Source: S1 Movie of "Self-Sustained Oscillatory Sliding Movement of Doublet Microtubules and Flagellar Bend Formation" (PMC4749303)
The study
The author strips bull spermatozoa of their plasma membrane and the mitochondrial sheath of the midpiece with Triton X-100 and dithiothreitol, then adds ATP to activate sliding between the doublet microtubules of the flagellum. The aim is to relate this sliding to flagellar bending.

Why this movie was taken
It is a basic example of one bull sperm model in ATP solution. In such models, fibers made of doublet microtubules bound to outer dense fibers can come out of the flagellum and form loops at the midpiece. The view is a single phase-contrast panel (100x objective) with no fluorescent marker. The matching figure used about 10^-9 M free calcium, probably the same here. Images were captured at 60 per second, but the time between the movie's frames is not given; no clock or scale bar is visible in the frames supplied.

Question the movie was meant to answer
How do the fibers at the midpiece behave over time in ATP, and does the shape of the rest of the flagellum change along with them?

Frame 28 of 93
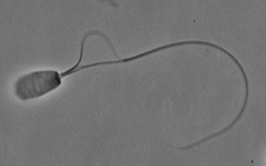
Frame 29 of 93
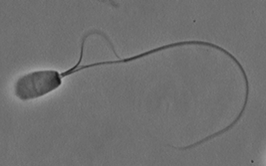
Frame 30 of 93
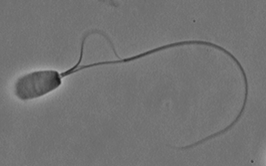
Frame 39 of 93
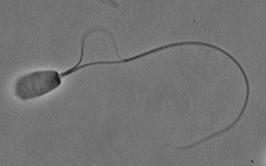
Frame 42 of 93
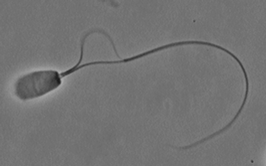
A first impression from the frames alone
Loop reversal, shaft bowing and the hook's change of shape occur together as a switch. Seen: the loop grows with the shaft nearly straight through about frame 37. By frame 39 the shaft bows toward the loop just behind the neck and the loop starts to shrink. By about frame 45 the hook's far side has moved inward by about a flagellar thickness, and it stays there. The shaft and hook change in a few frames, although the loop needs about 50 more frames to empty. Inference: a change of mechanical or dynein state along the flagellum, rather than loop length itself, may set tail shape. Pushing on the looped fiber would put the shaft in tension, so losing that push could let the shaft bow. This resembles the switch between opposing dynein sets proposed for a normal beat, slowed and made visible. Cause and order are open.

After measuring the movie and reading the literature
Sperm tail shifts shape as fiber loop reverses
In one stripped bull sperm, at the one moment filmed when a slowly growing fiber loop began to shrink, the rest of the midpiece and the curved tail shifted shape within about half a second, although the loop took some three seconds to empty.

The limit comes first: this is one reversal in one cell, seen in 1 of 5 movies, and the clearest comparison cell does not show it.

Stripped of membrane and mitochondria, this bull sperm pushes a fiber out of its midpiece into a loop and then draws it back. When the loop turns from growing to shrinking, the remaining shaft and hooked tail also change. That part is confirmed. Loop height rises and falls almost linearly and turns at frame 36.7 (other fits 37.1-37.9). The shaft moves up to 2 px toward the loop between about frames 36 and 40 and stays bowed until the loop is nearly gone, although the loop needs about 50 frames to empty. In this cycle, shaft shape follows the direction of sliding rather than loop size.

The hook changes in two phases. At 37-38 it makes its largest single-frame movement of the movie; by 40-42 it has reversed, settling with the upper limb outward and the lower limb inward by 2-3.5 px. The hook also comes into better focus, so some of the change is three-dimensional. Head and dust controls argue against a whole-cell tilt, focus shift or splice. But the hook wandered by about 1 px before the event and kept drifting after it, so it is not a clean switch between two fixed shapes.

The cause is untested. A change of active sliding state fits the timing and the separate places, as in the author's scheme. Against it, that scheme and Fig 3 expect a small basal loop to open at retraction, while here a faint fork at the shaft root closes. Elastic release of force is nearly as good; strand regrouping and hook lift may contribute. Order cannot be settled, and my tension test failed.

S4 reverses without a snap, and its small basal strand moves gradually and earlier than the turn. S2 and S3 crop most of the tail. S5 beats smoothly.

The paper says such fibers retract without flagellar bending, plots only loop displacement for this cell and prints the bowed shaft without comment. In other cells it reports loop-bend coupling and a focused planar tail at maximum extrusion. What is left as new is a small, real, unreported event that qualifies one phrase of the paper. It is a new case of the known idea of switching between sliding sets, if it is a switch at all.

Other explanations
1. Passive mechanics: the push on the looped fiber changes sign and shaft and tail relax elastically. For: the hook lurch coincides with the reversal. Against: the later hook reversal is not a simple relaxation. About 35%; may coexist with the best explanation. The shaft-tension form of this, proposed by the first reader, is untested: path tracing jumps between strands at the neck and its apparent shortening (about 54.5 to 53.5 px) cannot be trusted.
2. Strand regrouping at the shaft root: a faint fork closes at 37-38. Explains part of the shaft bow, not the hook. About 15% as main cause.
3. Hook roll, lift or release from the glass: fits the local focus change and the jump; does not by itself explain the shaft. About 10% as the main cause, likely a contributor.
4. Whole-field tilt, focus, drift or splice: argued against by head, dust and frame-difference controls. Under 3%.
5. Chance coincidence of a hook jump with the reversal: with one event it cannot be excluded, though it is the largest hook step in 93 frames.

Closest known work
Nearest: PMC4749303 (source, opened and read whole): same cell, same loop cycle, and general loop-bend coupling in other cells. Left as new: a measured step of shaft and hook at the loop's turn, in a cell described as not bending, and its two-phase, partly out-of-plane hook change. PMC6249098 (opened, matched passages only): switch-point / switch-inhibition review; same idea of all-or-none switching, no extruded loops. Not opened, abstract openings only: PMC10310797, PMC9232216, PMC8048621, PMC10063217. The source's references 1 and 2 (earlier Ishijima work, the most likely place for prior reports) did not come up in the open set and were not read, so absence from print is not established.

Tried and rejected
Whole-cell drift, focus, brightness or splice. A shaft lead: one fit gives about 1 frame, but sigmoid midpoints trail the loop, so order stays open. Tension test by shaft length: unreliable. Repetition: S4 no snap; S4's lower basal strand starts to move near frame 30, well before its loop turns, and gradually; S2/S3 tail changes about 1 px, with one 0.4 px step near S3 frame 46 not tied to a fitted reversal; S5 smooth. Loop and shaft traces after frame 85 discarded because strands merge. 'Two held shapes' dropped because the hook drifts before and after.

